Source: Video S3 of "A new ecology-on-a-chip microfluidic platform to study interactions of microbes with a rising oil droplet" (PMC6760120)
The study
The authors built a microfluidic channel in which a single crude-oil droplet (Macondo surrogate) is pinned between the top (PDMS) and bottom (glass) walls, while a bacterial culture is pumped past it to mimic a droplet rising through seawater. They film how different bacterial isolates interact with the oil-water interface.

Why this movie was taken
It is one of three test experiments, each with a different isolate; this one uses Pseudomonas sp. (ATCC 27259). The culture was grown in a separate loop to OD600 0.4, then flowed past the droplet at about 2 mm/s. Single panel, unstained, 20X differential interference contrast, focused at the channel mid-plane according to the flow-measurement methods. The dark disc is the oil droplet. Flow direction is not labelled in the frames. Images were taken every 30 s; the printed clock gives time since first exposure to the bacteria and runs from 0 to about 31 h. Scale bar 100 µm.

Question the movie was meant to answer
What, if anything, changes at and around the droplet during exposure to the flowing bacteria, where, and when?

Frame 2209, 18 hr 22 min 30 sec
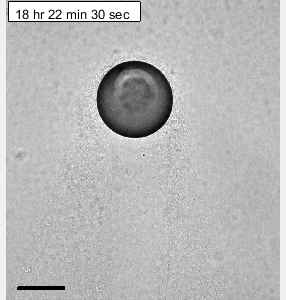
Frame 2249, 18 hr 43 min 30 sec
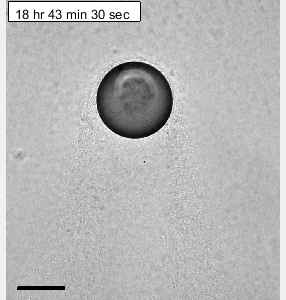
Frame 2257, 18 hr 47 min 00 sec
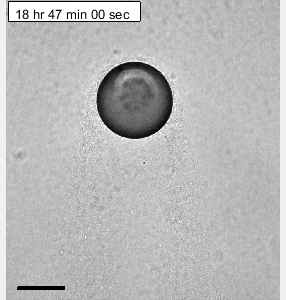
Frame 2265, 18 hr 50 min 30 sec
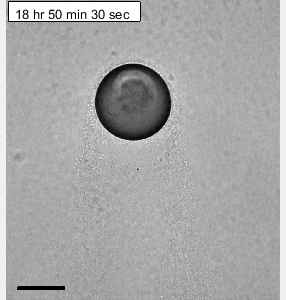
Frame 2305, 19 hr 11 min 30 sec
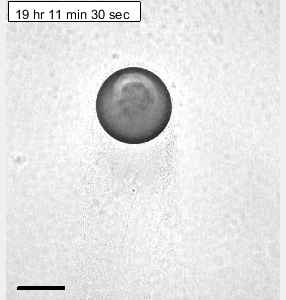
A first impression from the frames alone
A remnant that stays put on one shoulder marks the future dense cap, while its mirror-image partner slides away and that shoulder stays loosely coated. From about 15 h the thinned layer leaves two dark bodies, one beside each upstream shoulder. One stays almost fixed beside the leading tip through the whole loss phase (frames 1807-2658), and the second coat condenses around it into the thick cap. The other creeps round the oil at a roughly constant stand-off, from the upstream shoulder to about the equator, between frames 2126 and 2658. That is some tens of micrometres in about 4.5 h, and this shoulder never gains a dense cap by 31 h. My notes mention the fixed body as a possible seed but not the moving partner, which acts as a natural comparison. Inference: a firmly anchored remnant may set where the second biofilm nucleates, so the lopsided coat could be structural memory of the first layer. One pair in one droplet cannot show cause, and the fixed body may be wall debris that traps incoming cells.

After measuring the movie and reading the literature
A landed clump, not a remnant, precedes regrowth
On one oil droplet that lost and regained its bacterial coat, the supposed leftover of the old coat is a speck that arrived later, and the thick one-sided new coat starts darkening when a clump appears at the upstream tip, although the first coat was already slightly lopsided to the same side.

Tests this claim needs and lacks: replicate droplets, full-rate images around 21.4 h, depth, and a count of clumps that landed without a cap. Everything below rests on one droplet and one regrowth.

The claim was that a remnant of the first bacterial coat stayed on one upstream shoulder and seeded the second coat, while its twin slid away from a shoulder that stayed loosely coated. Both bodies are real, but neither is a remnant exposed by thinning (0 of 2). The left body's position is empty in all 13 sampled frames from 1702 to 1786, and the body is there from 1793 on. It then stays at -19 to -24°, creeping some 10-16 µm relative to a fixed wall spot. The right body was already present at 30° by frame 1002, during the first coat, and moved to 93° by frame 2731. They are not a matched pair.

Why one stayed has a plain candidate answer: coat texture tends to creep in opposite directions on the two sides, with no measured drift at -15 or 0°. The left body landed near there. The drift measurement is coarse and weak in the relevant window, so this is inference.

For about 6 h after the left body landed, no cap formed. Between frames 2563 and 2570 a dark fibrous clump appears beside it and then folds towards the oil over the left shoulder. Tip texture doubles. All six sectors rise somewhat at that frame, but only the tip left of centre and the left shoulder step up and stay well above; these are the largest steps after frame 1900 in those sectors. The left shoulder then darkens steadily. The right follows hours later and is clearly darkened by frame 3711, so it lags rather than staying loose.

Strong evidence points the other way too. The first coat already leaned left, thicker at -60° than +60° in 8 of 8 frames and at -20° than +20° in 7 of 8, and carried a dark feature near -10 to -15° until about frame 1700. A standing asymmetry of flow or wetting could therefore have placed both the clump and the cap. I put clump seeding of the side at about 55% and standing asymmetry at about 40%.

The source paper reports dispersal and denser regrowth; in what I read it does not report the bodies, clump or lag, and Fig. 4f shows the final one-sided shape. The nearest paper, the group's companion study, describes the cycle with similar time-scales in five further experiments, which argues against a chance landing setting the time. Floc-seeded streamers are known on solid pillars. What remains new is narrow: one clump, seen once, at the start of one lopsided regrowth on oil, cause untested.

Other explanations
1. Standing asymmetry of flow, wetting or pinning sets the lopsided coat, clump incidental: about 40% as main cause. For: the first-coat counts above; its best symmetry axis is +2 to +10° in 8 of 8 frames, the second coat's +20 to +32° in 6 of 6; a dark feature sat near -10 to -15° in the first coat from about frame 150 to about 1700, near where the left body later landed. Against: the second coat is much more lopsided, and the large left-right split in darkness begins only at the clump's frame.
2. Left body acted as a hook for the clump: about 30%, compatible with (a). For: the clump appears immediately beside it. Against: the clump touches the near-oil layer at first sight; depth unknown.
3. Remnant of the first coat nucleates the second, as written: about 3%. Against: the body is absent in 13 of 13 frames before 1793. A weaker form, invisible material left at the same site, is not excluded.
4. Wall debris: about 35% that the left body lies on or near a wall; it resembles out-of-focus wall spots but creeps relative to the fixed one.
5. Focus, illumination or stage artefact: under 5% for the cap, which persists and thickens to the end; the large brightness changes and the shift are at frames 2262-2311. A small general change at frame 2570 is possible.

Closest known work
Nearest, PMC7062730 (opened by passages): same group, isolate and platform; describes dispersal and reformation, with stages and time-scales confirmed in five further experiments, and assigns initial streamers to precursor threads rather than pre-formed flocs from upstream. Its panels at 21 h 33 min and 30 h 53 min are close to this movie's times; whether it is the same run was not tested and its figure was not viewed. Left as new: the clump at the start of dense regrowth and the left-right lag, neither found in the passages read. Its repeatable time-scales speak against a chance landing setting the time of regrowth.
PMC4538384 (opened by passages): pre-formed flocs stick to micropillars and form streamers; solid pillars, not a second coat on oil.
Abstract openings only: PMC4807362, PMC4774936 (biofilms begun from aggregates), PMC12844980 (growth, exodus and regrowth in S. aureus), PMC7275075 (flow and curved surfaces).

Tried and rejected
The first Cartesian tracker lost the right body run backwards because of the oil-edge exclusion; replaced by a polar tracker. Intensity kymographs mix in the bright halo, so texture was added. Texture thickness fails once the coat is dense (last window), so darkness was used. The edge script stopped at frame 3711 on an index error; values for 3711 are from a check. The step search covered only frames after 1900 and three sectors. One stagnation-point search returned only unrelated flow modelling; the search for remnant-seeded regrowth found no match.

